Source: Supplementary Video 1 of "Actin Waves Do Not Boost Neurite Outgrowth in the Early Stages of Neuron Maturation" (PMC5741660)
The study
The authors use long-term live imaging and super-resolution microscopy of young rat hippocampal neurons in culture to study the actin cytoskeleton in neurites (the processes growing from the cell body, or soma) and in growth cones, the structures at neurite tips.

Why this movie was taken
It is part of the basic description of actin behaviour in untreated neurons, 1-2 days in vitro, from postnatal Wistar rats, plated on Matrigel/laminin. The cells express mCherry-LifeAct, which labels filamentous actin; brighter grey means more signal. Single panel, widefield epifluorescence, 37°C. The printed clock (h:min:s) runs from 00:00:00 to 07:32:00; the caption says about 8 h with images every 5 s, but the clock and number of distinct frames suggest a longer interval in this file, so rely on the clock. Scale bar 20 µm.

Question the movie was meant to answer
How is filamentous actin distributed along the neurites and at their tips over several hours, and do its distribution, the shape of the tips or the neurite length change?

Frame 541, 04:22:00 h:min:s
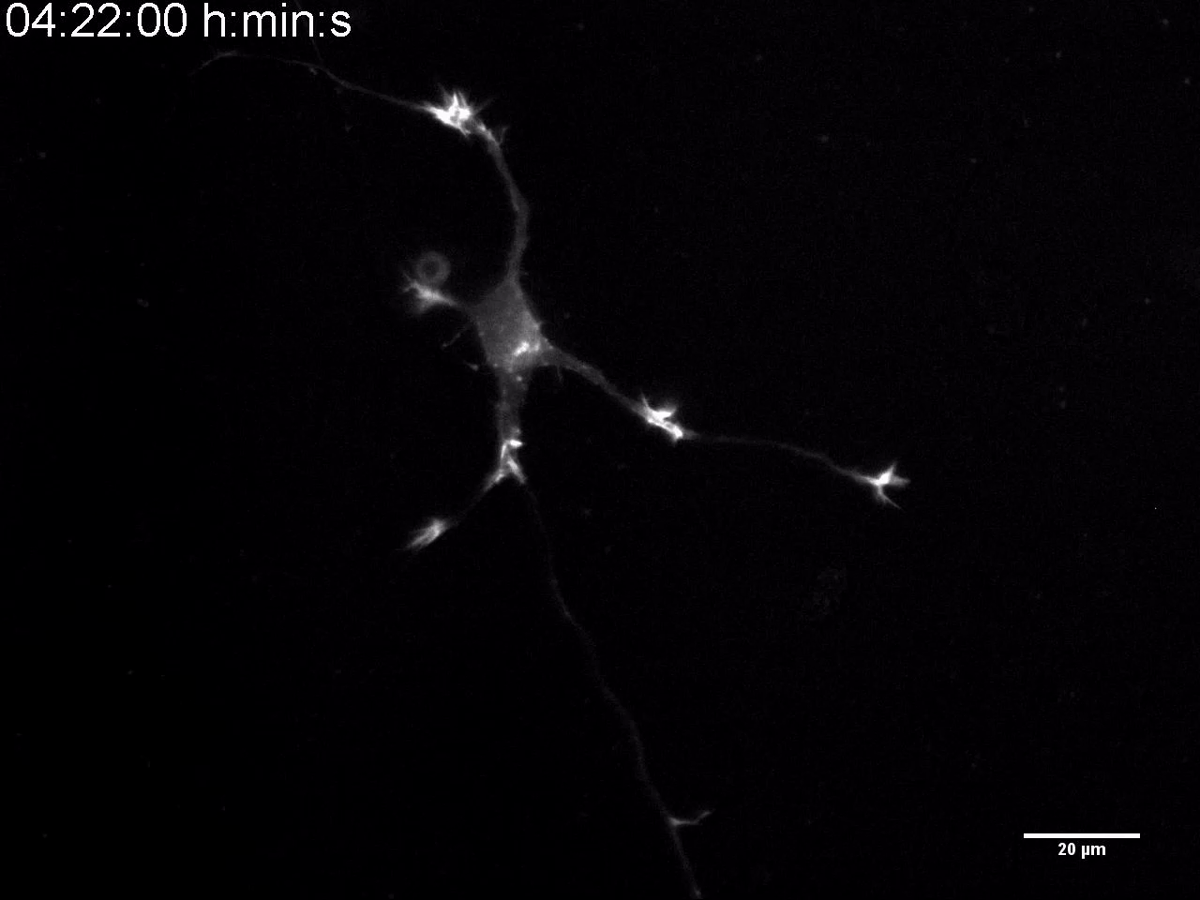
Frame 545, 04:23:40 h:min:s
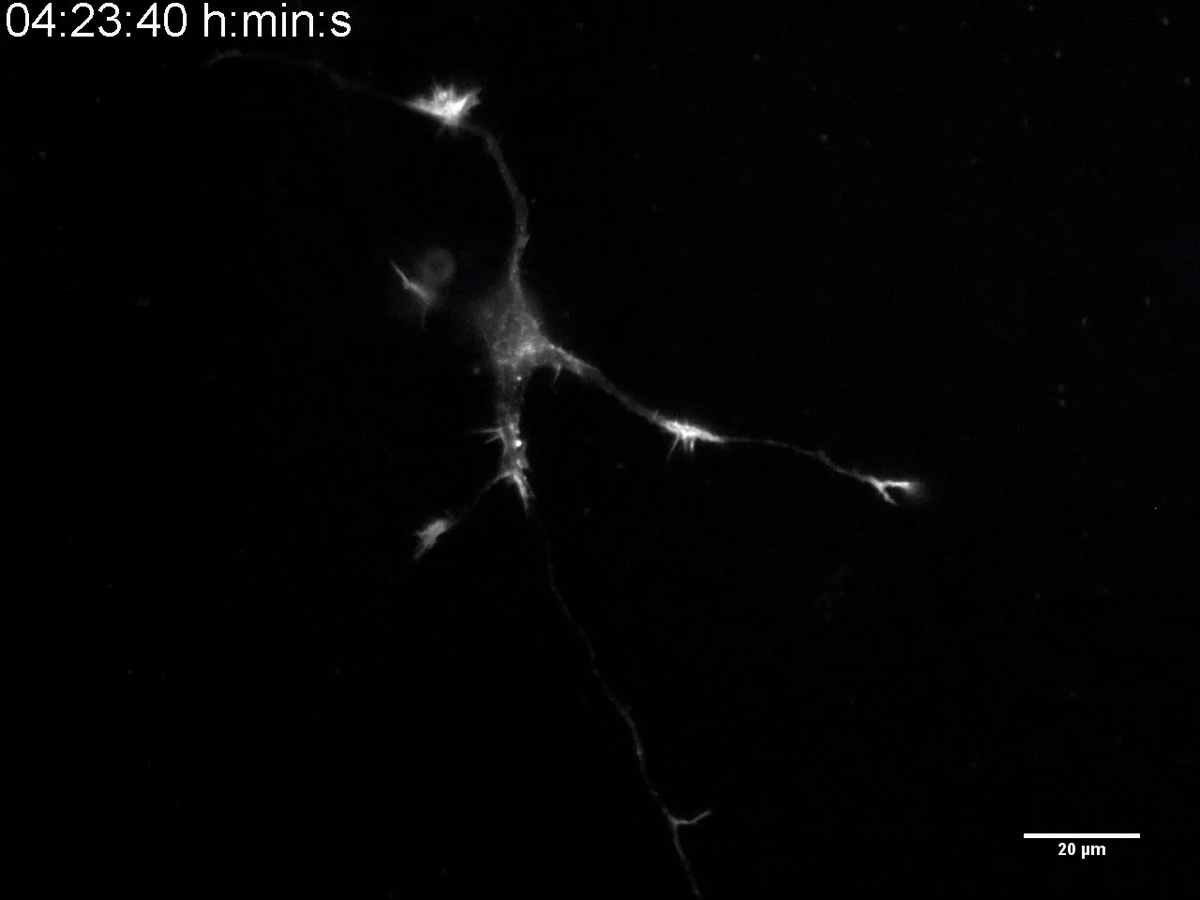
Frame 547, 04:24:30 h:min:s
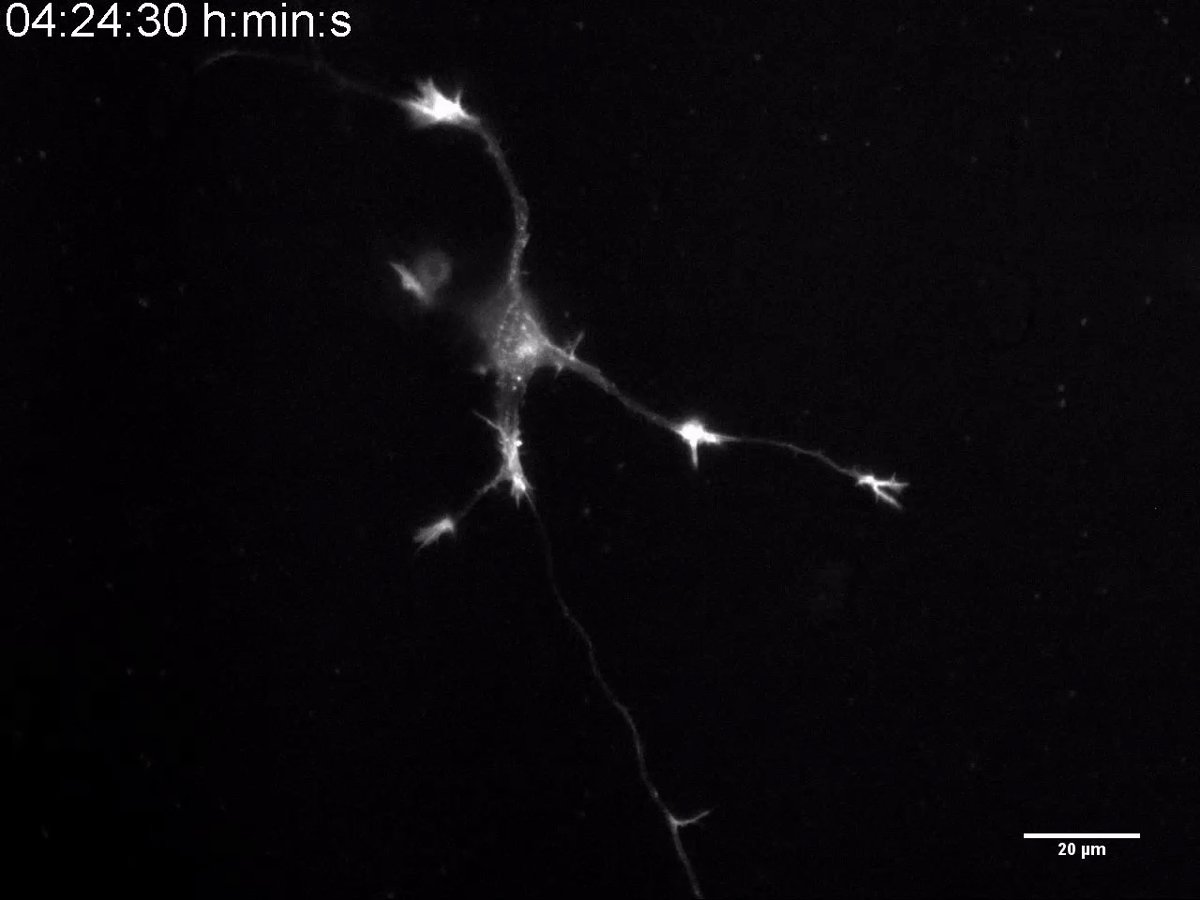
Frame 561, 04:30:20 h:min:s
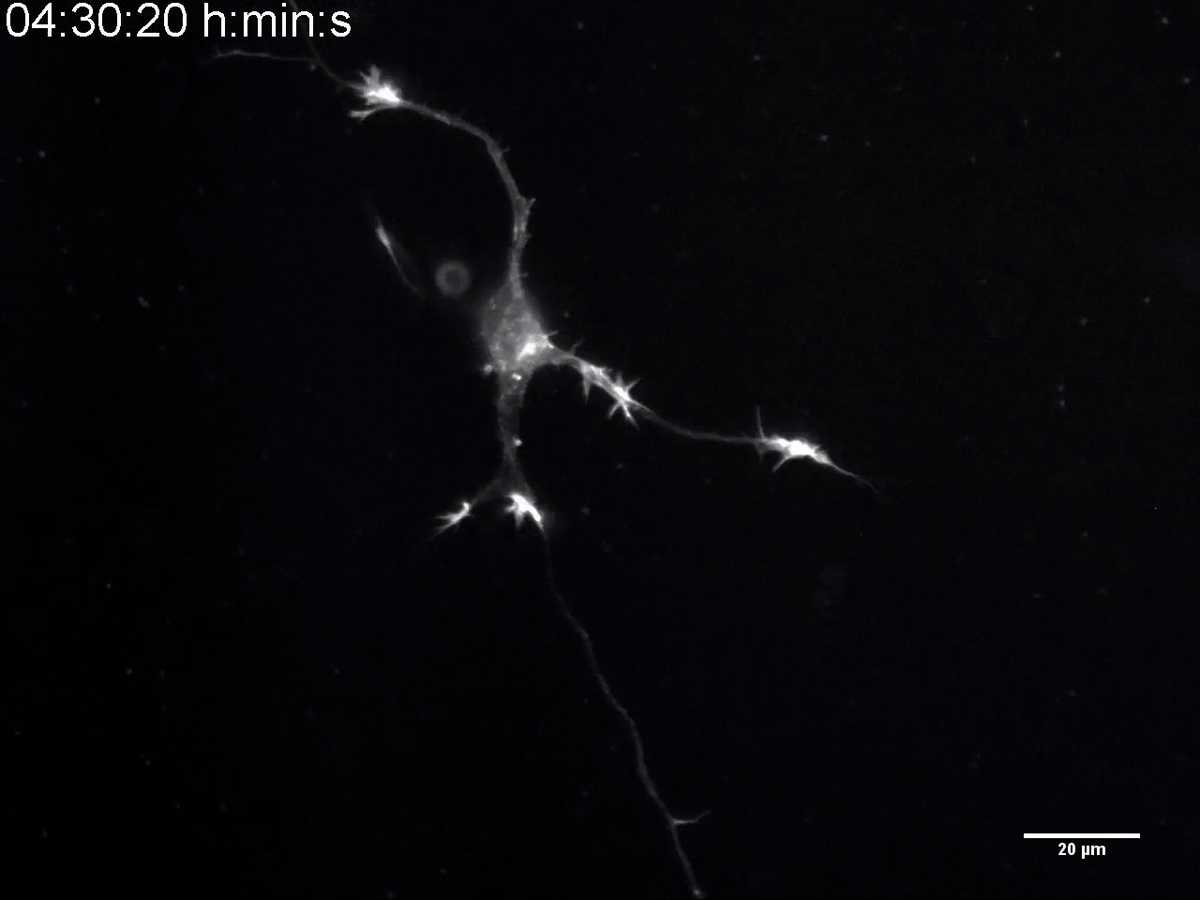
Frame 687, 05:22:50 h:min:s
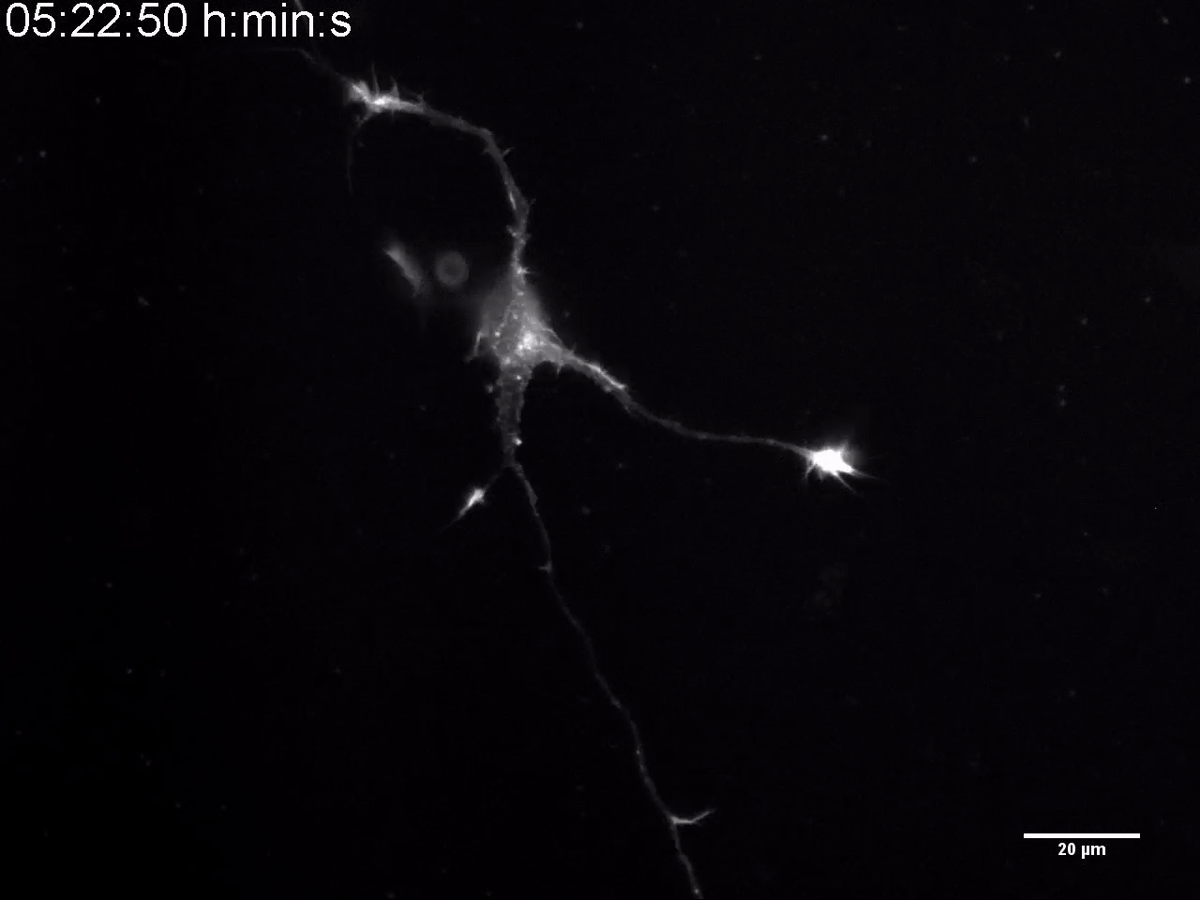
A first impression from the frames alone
Actin patches appear to travel in both directions along one thin link, possibly turning round at the soma. Seen: a LifeAct patch leaves the soma edge by 04:13-04:22 and is a narrow patch partway up the process at 04:30-04:33. By 04:38-04:45 an upper-neurite wave turns off the outer shaft at the other end. At 04:57 a narrow patch lies midway along the process and is moving toward the soma. At 05:09 a blurred patch sits on the soma edge. At 05:22-05:34 a patch moves back out toward the upper shaft. The distance between the 04:57 and 05:09 positions is roughly 20 µm in about 12 min, close to wave speed in this cell. Known: actin waves in neurites are normally described as moving from soma to tip. Inference: a wave may leave one neurite, run along a self-contacting process to the soma and either re-emerge or trigger a new wave there. The notes treated the soma-edge patch as separate, but its timing and place also fit arrival of the descending patch. Alternative: two processes from opposite ends that only overlap or touch, each carrying its own outward wave. Defocus near the soma leaves continuity unproven.

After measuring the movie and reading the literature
Two separate sprouts, not one two-way actin link
In one young neuron, actin patches that seemed to shuttle both ways along one thin link are better explained as the tips of two separate short processes, one growing from the cell body and one branching off a neighbouring neurite, each carrying its patch outward.

What cannot be tested comes first: with one actin label in 2D widefield there is no proof that the strands are separate membranes, and a thread dimmer than the visible strands is not excluded. All of this is one cell and three patch movements.

Neurons at this stage send growth-cone-like actin waves from the cell body to neurite tips. The first reader thought one thin link beside the soma carried patches both ways, and that a descending patch might reach the soma and turn round.

All three movements are real. From about 04:14 to 04:37 an actin tip leaves the soma and climbs about 30 µm; from 04:50 to 05:04 another descends from the upper neurite; from 05:13 to 05:34 a third climbs. Fitted speeds are 1.1, 1.8 and 1.5 µm/min, with drift of a pixel at most and no repeated frames.

They do not share one track. Two lines lie 2.6 µm apart near the upper neurite and 7.5 µm apart near the soma. The descending process was built during the movie: a wave front leaves the upper shaft around frames 565-585, lingers, then grows down as a side branch. The soma region had already sprouted twice without a descending patch.

The reader's refuting test is largely met. The one descending patch stalls, dims in place, and leaves a remnant that shortens upward. At thresholds 10-20 its tip stays 9.7-15.5 µm from soma-connected signal in every frame kept from 633 to 653. The soma-edge patch of 05:09 starts at the soma as a broad protrusion. Joining the two gave the quoted 20 µm in 12 minutes.

Against this: the dimmest point across the gap reads 4.9-5.5, above an early empty level of 3.6 and not far below a visible strand at 7.2-8.4; and the fade and the soma brightening fall within two minutes. The second climbing patch also ends beside the branch stub, so contact there is possible.

The simplest account is two transient processes facing each other, each with an outward-moving tip. That agrees with the source paper, which describes mainly anterograde waves and, for this movie, plots only the right neurite. Video 2 also shows a branch growing out with its own actin-rich tip. Retrograde waves are reported elsewhere under local Arp2/3 inhibition. Wave-linked branching is claimed in the title of Flynn 2009, which I could not open. The alternation of the two sprouts is three strokes in one cell; its cause is untested and chance explains it as well.

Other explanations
1. First reader's reading (wave runs down one continuous link to the soma and turns round or triggers a wave): about 3%. For: 1-2 min coincidence; a very dim thread is not excluded. Against: different tracks, about 10 µm with no bright signal crossing, remnant shortening upward, soma region already active on its own.
2. Indirect coupling (tension, diffusible signal or unseen thread makes the soma sprout when the branch tip stalls): about 4%, untested. For: the same coincidence, 1 event. Against: 2 earlier soma sprouts had no such trigger.
3. Focus or display artefact creating the patches: about 1%. Defocus occurs at 655-661, but each movement spans many sharp frames.
4. Floating ring-like debris or another cell's process making the patch: about 1%. The ring stays nearly in place during the event and separate from the tracks.

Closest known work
Nearest opened: PMC5741660 (source; most of text read): same cell, outward waves, growth/retraction cycles. Left over as new: only that in this cell a soma sprout and a shaft branch face each other, a descriptive detail.
- PMC4805541 (opened, keyword passages): waves go from cell body to tips; no return wave in passages.
- PMC5372798 (opened, keyword passages): soma-to-tip waves shared among neurites; no return wave in passages.
- PMC13538037 (opened, keyword passages): retrograde waves from growth cone towards soma in 14 of 25 neurons under local soma CK-666, 1 of 19 controls. So retrograde waves are already in print; ours is not shown to be one.
- PMC12457675 (opened, keyword passages): no match.
- PMC6168249 (abstract only): actin blobs in dendrites move bidirectionally at about 1 µm/min and stall where branches form; shafts, not two facing processes.
- PMC2845293, Flynn 2009 (NOT opened, not in the open collection): title in reference lists says growth cone-like waves promote axonogenesis and neurite branching.

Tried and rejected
Whole-field phase correlation for drift gave spurious shifts; replaced by template matching. A single-path kymograph was dropped because projections show two tracks. Both two-path kymographs show the visible patches, so absence of a bright crossing is meaningful for patches of that brightness. Thread search by frame averaging shows a faint remnant of the soma sprout curving upward, not visibly joining the descending tip; the weakest-link test was inconclusive for very dim threads. The retrograde-wave, turn-round and single-link readings are not supported.

